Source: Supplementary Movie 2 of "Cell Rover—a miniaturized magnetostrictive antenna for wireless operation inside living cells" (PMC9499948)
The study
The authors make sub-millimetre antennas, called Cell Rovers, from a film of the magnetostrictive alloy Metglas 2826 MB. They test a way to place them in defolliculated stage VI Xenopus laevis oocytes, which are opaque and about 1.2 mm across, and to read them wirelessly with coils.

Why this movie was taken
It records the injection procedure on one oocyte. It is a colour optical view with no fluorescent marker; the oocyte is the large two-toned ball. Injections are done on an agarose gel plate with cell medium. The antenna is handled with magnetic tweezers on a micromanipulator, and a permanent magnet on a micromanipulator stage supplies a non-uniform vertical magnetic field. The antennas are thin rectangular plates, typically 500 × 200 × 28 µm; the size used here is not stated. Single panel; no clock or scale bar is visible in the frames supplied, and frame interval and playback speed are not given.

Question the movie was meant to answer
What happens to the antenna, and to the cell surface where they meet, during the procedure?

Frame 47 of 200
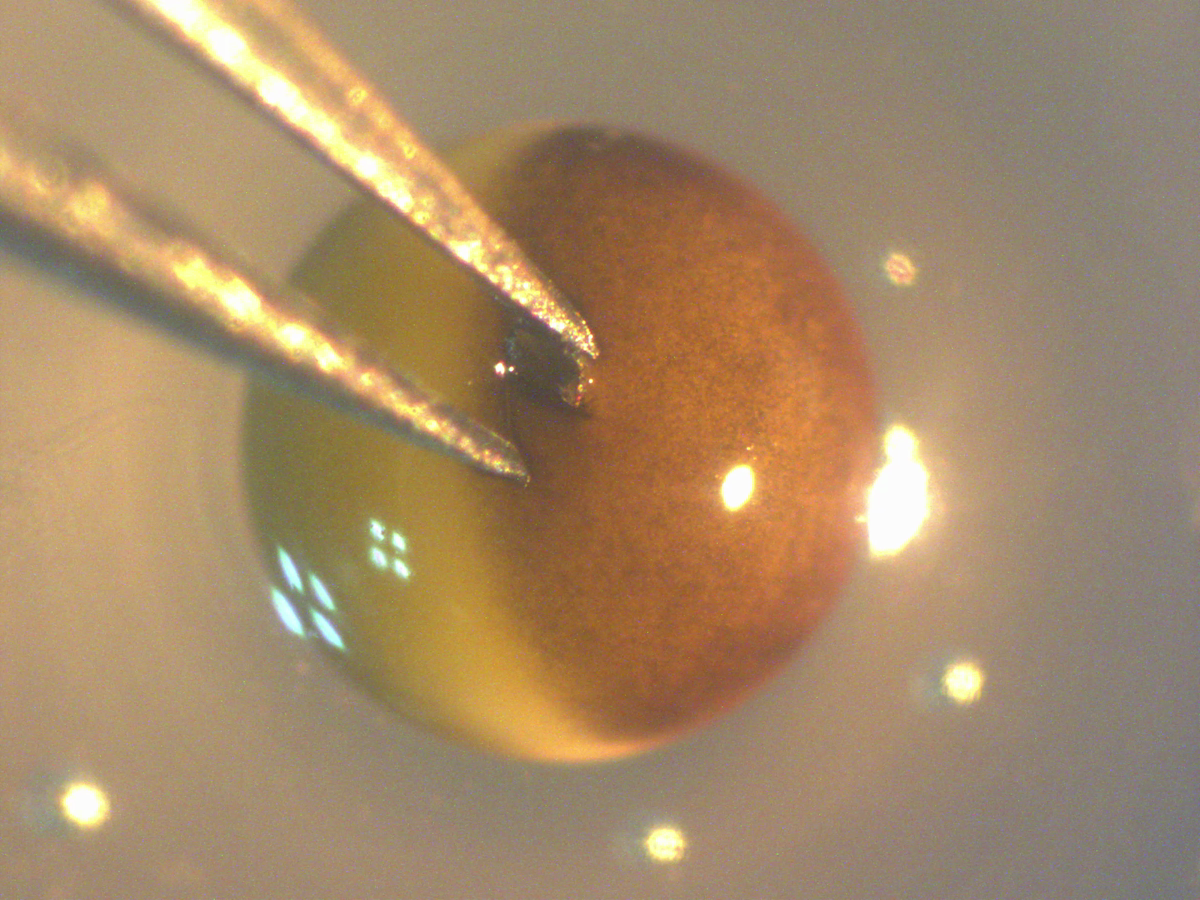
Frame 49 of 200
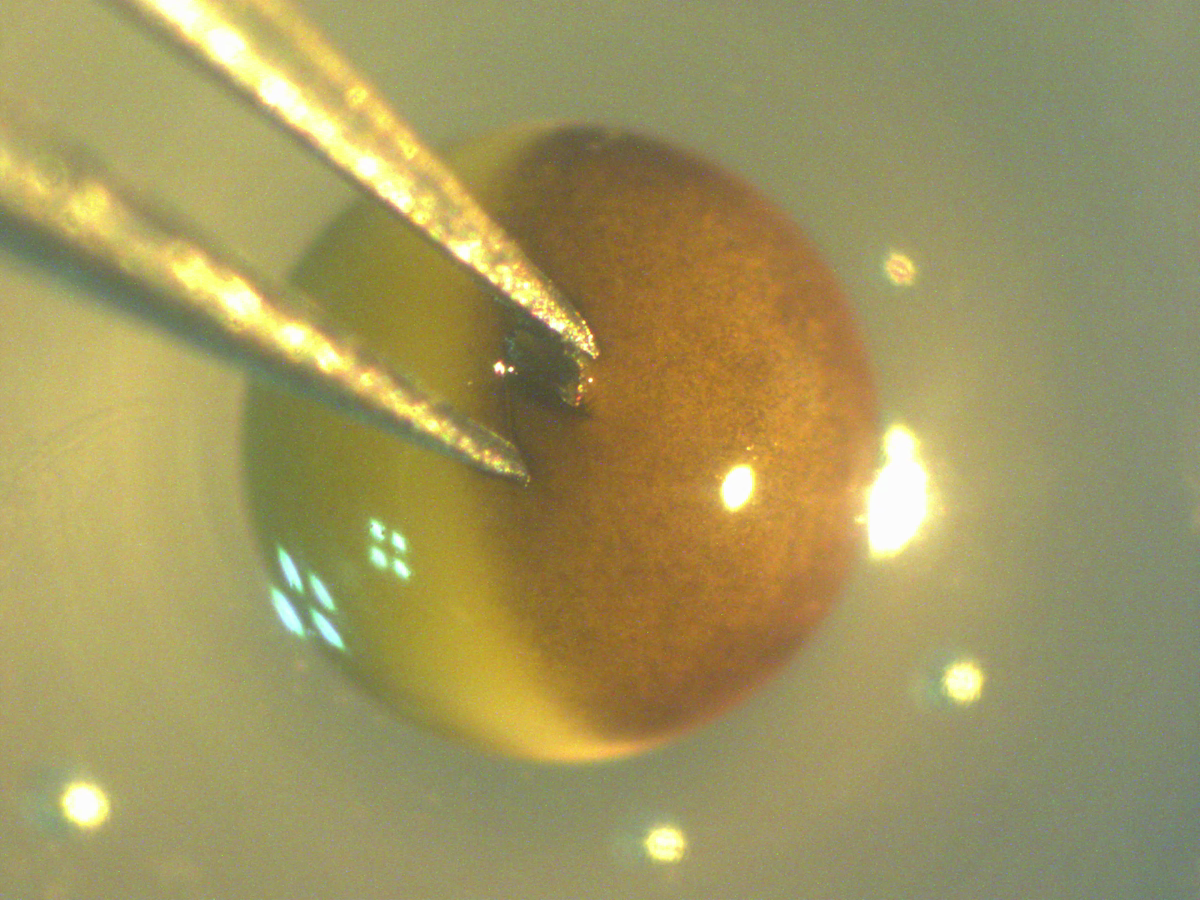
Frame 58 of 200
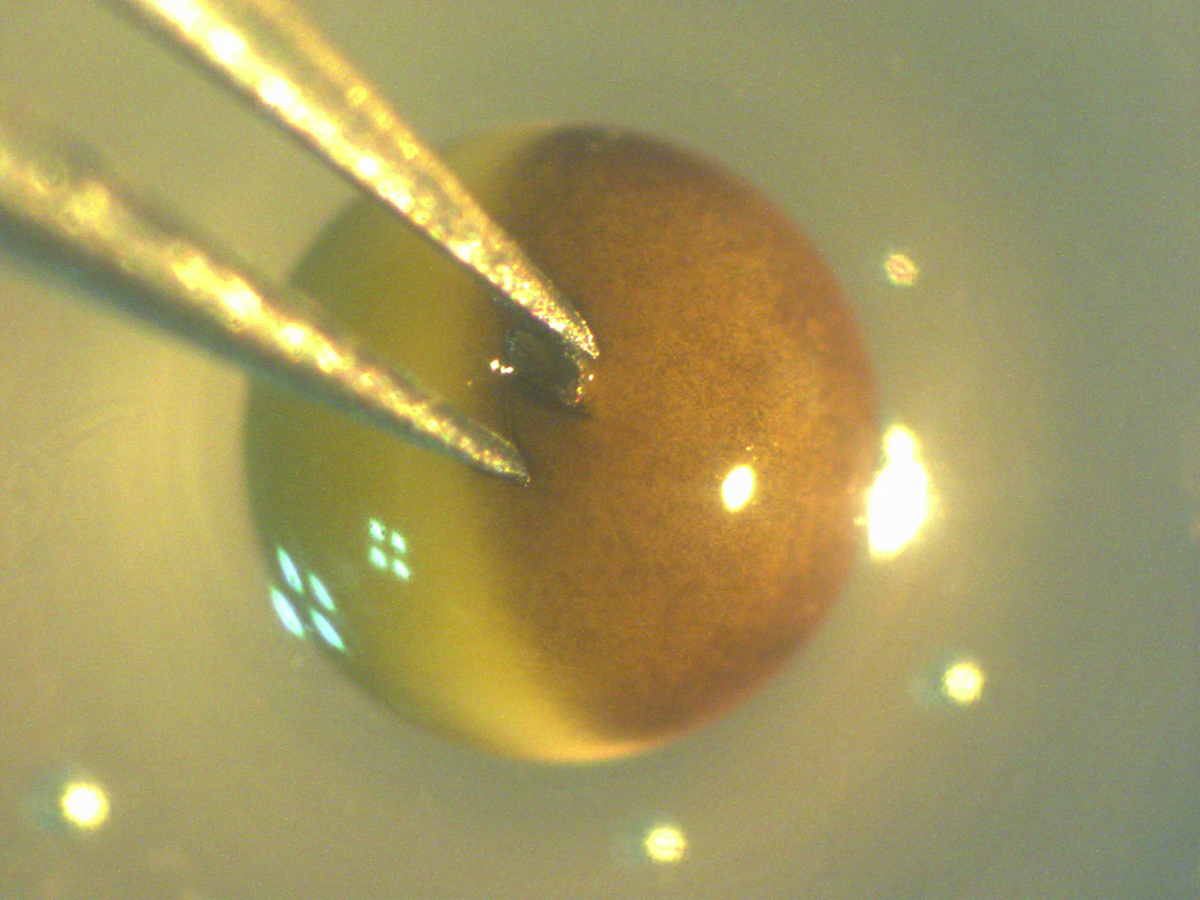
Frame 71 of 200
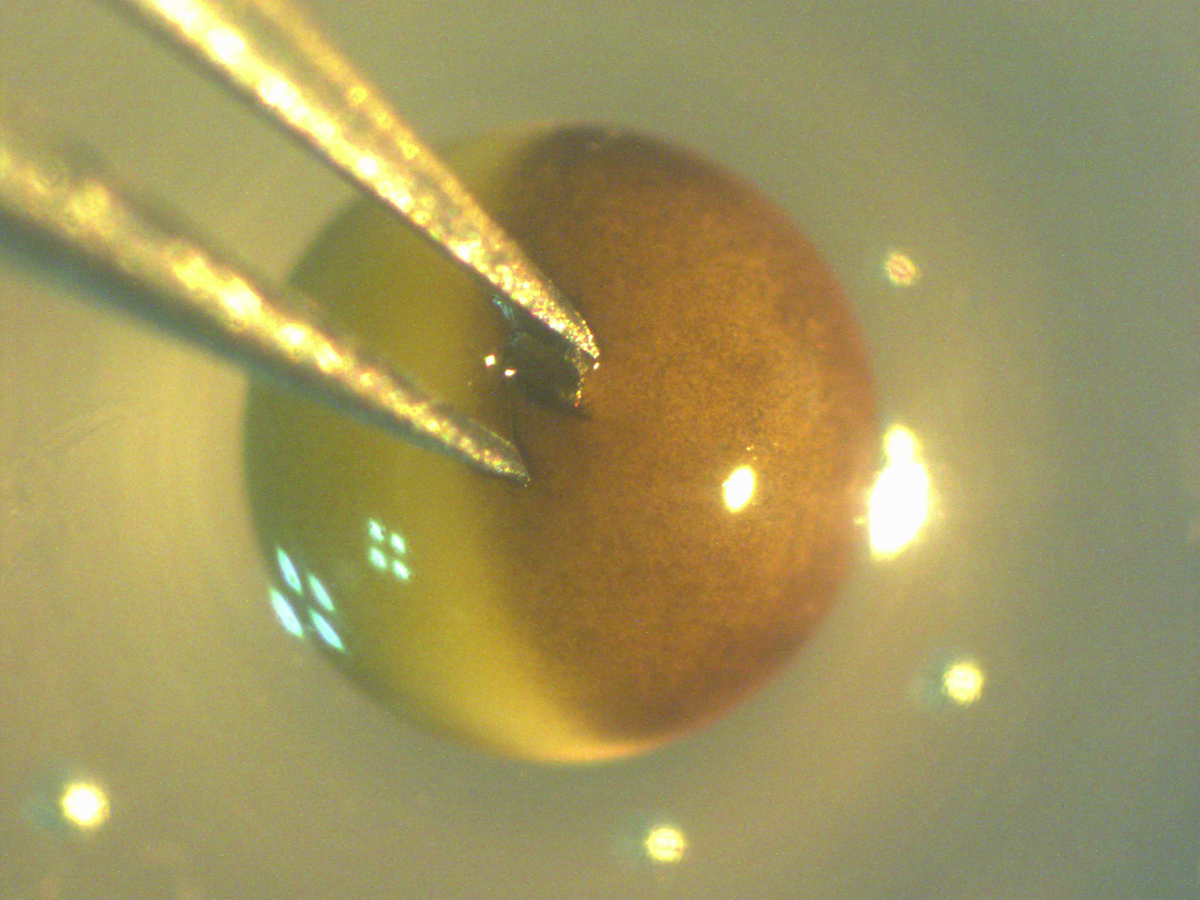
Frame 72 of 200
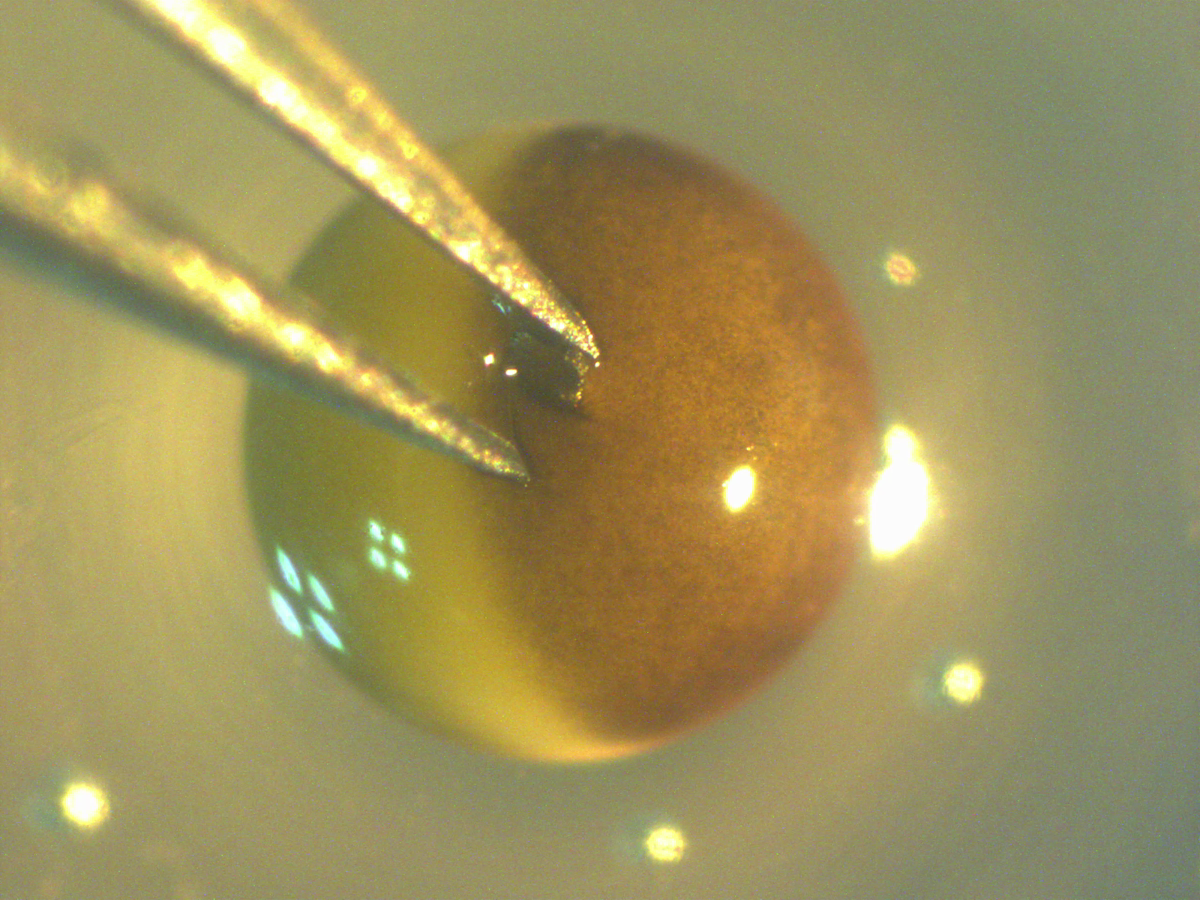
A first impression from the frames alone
Light on the substrate may report the magnet's position, and its phases match those of the antenna and cortex. Seen: the medium beside the vegetal half brightens from about frame 46 while the plate's glints start to shift. A warm patch, bands and a fixed dark streak in the gel are clear by about frames 91-92, just as the plate starts to move. They stay through the descent and the early cleft stage to about frame 162, then the patch and bands soften from about 163-174. The late easing of pigment away from the cleft falls in that last period. The earlier notes treat these changes as incidental light. Inference: if a reflective magnet or its stage below the dish causes them, the movie carries its own force timeline: approach, full pull, withdrawal. The cortical recoil after 162 would then be unloading of an antenna still coupled to the surface, not spontaneous relaxation or healing. The antenna staying hidden as the pull eases would mean that retention no longer needs full force.

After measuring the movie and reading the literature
Background light may reveal when the magnet moved
In one film of a magnetic plate being pulled into one frog egg cell, stepwise light changes in the gel probably mark when the unseen magnet was moved, and as the light steps back the cell surface eases slightly in the same frames while the plate stays out of sight.

A frog oocyte takes in a magnetic plate when a magnet below the dish pulls on it. The film has no record of the magnet; the first reader proposed that light in the gel supplies one. The deciding tests cannot be run here: there is no stage log, no magnet-only movie and no second cell. The cause is therefore inferred.

The light change is real. Colour toggles before frame 49 are camera behaviour, but a spatial pattern remains after normalising to the opaque cell. Between frames 91 and 96 the gel changes by up to about 14% in both directions, while the opaque surface varies about four times less. The pattern steps, holds at 96-157, then passes back through similar states in reverse order, ending near its frame 63-80 state. A mechanical part moving up, holding and partly returning would do this, and Fig. 3a puts the magnet on a Z stage there.

The cell partly follows. A surface reflection is almost still at 83-91 and jumps in the two frames with the largest light steps, 92 and 95, as the plate sinks faster. After 158, eight of nine light steps move the reflection back, averaging 0.38 pixels against 0.07 in the other 14 transitions; correlation stays at 0.90 or more whichever point is dropped. Pigment beside the cleft, flat at 145-161, moves outward from 163, most near the cleft, and extrapolated relaxation does not predict this.

Several results count against a tight link. Most of the plunge happens under constant light. At 51-91, steps and non-steps differ little. Motion and tiny light fluctuations also correlate during the hold, where frame timing may contribute. Pigment is only weakly locked to steps (r=0.37). The plate's exposed area was already shrinking before 91, so the reader's phase match there is loose.

Thus the light observation is confirmed and the interpretation partly supported. Magnet movement is the likeliest source of the light; partial unloading is the likeliest main cause of the late easing, with slow relaxation contributing. The plate stays hidden at a light state where it had earlier been exposed, suggesting retention at reduced pull, only if light reports the magnet. Attachment to the cortex and complete withdrawal are not shown.

The paper reports the pull-in and a healed site; I found neither magnet timing nor recoil there. Incomplete recoil after magnetic loading is known in Drosophila embryos. A stage log, or moving the magnet with no antenna, would settle it.

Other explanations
1. Spontaneous relaxation or healing as main cause, about 15%. For: glint already drifting back under constant light; weak pigment locking (r=0.37). Against: extrapolation predicts no further easing; late motion is concentrated in light steps. A contribution is likely.
2. Operator's hand or shadow, about 12%. For: stepwise, and the stage is operated then. Against: opaque cell hardly changes, gel changes have both signs and retrace. It would still mark when the magnet was handled, not where it was.
3. Camera exposure or white balance: explains the colour toggles to f49, not opposite-signed local changes; about 2%.
4. Dish, focus or tweezer movement, about 5%: tweezers stable and sharpness shows no late step; one fixed reflection has weak late correlation 0.39 and means 0.189 v 0.088 px, far below the largest glint steps.
5. Uneven frame timing, about 6%: no clock. Frame gap correlates with motion at 96-157 (rho 0.50) but not at 158-200 (rho 0.16, p=0.47). Dropped source frames cannot be excluded.
6. Light shifting the saturated glint's centroid: possible at sub-pixel level; pigment onset at 163 argues against it as sole cause. A check on the second (vegetal) glint failed technically.

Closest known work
Nearest: PMC6509404 (opened, passages): a magnetic bead attached to the apical membrane in Drosophila embryos, 65 s force steps, displacement and deformation field, incomplete relaxation after force. Same kind: magnetic load and partial recoil. What is left as new: a possible example in a frog oocyte with a large plate, timed from incidental light, in one cell without force calibration.
PMC9499948 (source, opened): same movie; pull-in reported, recoil and light readout not found.
PMC4649616 (opened, passages): magnetic microrheology and creep in Xenopus oocyte nuclei; nucleus and small beads.
PMC1326199 (opened, passages): static fields of about 0.5 T and above rearrange cortical pigment in dejellied mature eggs over up to two hours, apparently irreversibly; no implant, and does not fit immediate small recoil.
PMC7966781 (not opened, search abstract): wireless chip inside a mammalian cell.

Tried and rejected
Raw brightness as a magnet signal: rejected, white-balance toggles dominate before f49. Light onset at 46: earlier spatial steps at 27-38. Plate starting to move only at 91-92: dark area already shrank from 5249 (f46) to 3682 (f91). Monotonic light scale: rejected. Pigment tightly step-locked: only weak. Light-locking in f51-91: little difference. First glint windows wrong, first plate-area threshold returned 0, both replaced. Vegetal glint tracking returned nan; automatic cell-edge detection jumped between features; neither used. Circular-shift p of 0 rests on 22 shifts, so at best p<0.05.

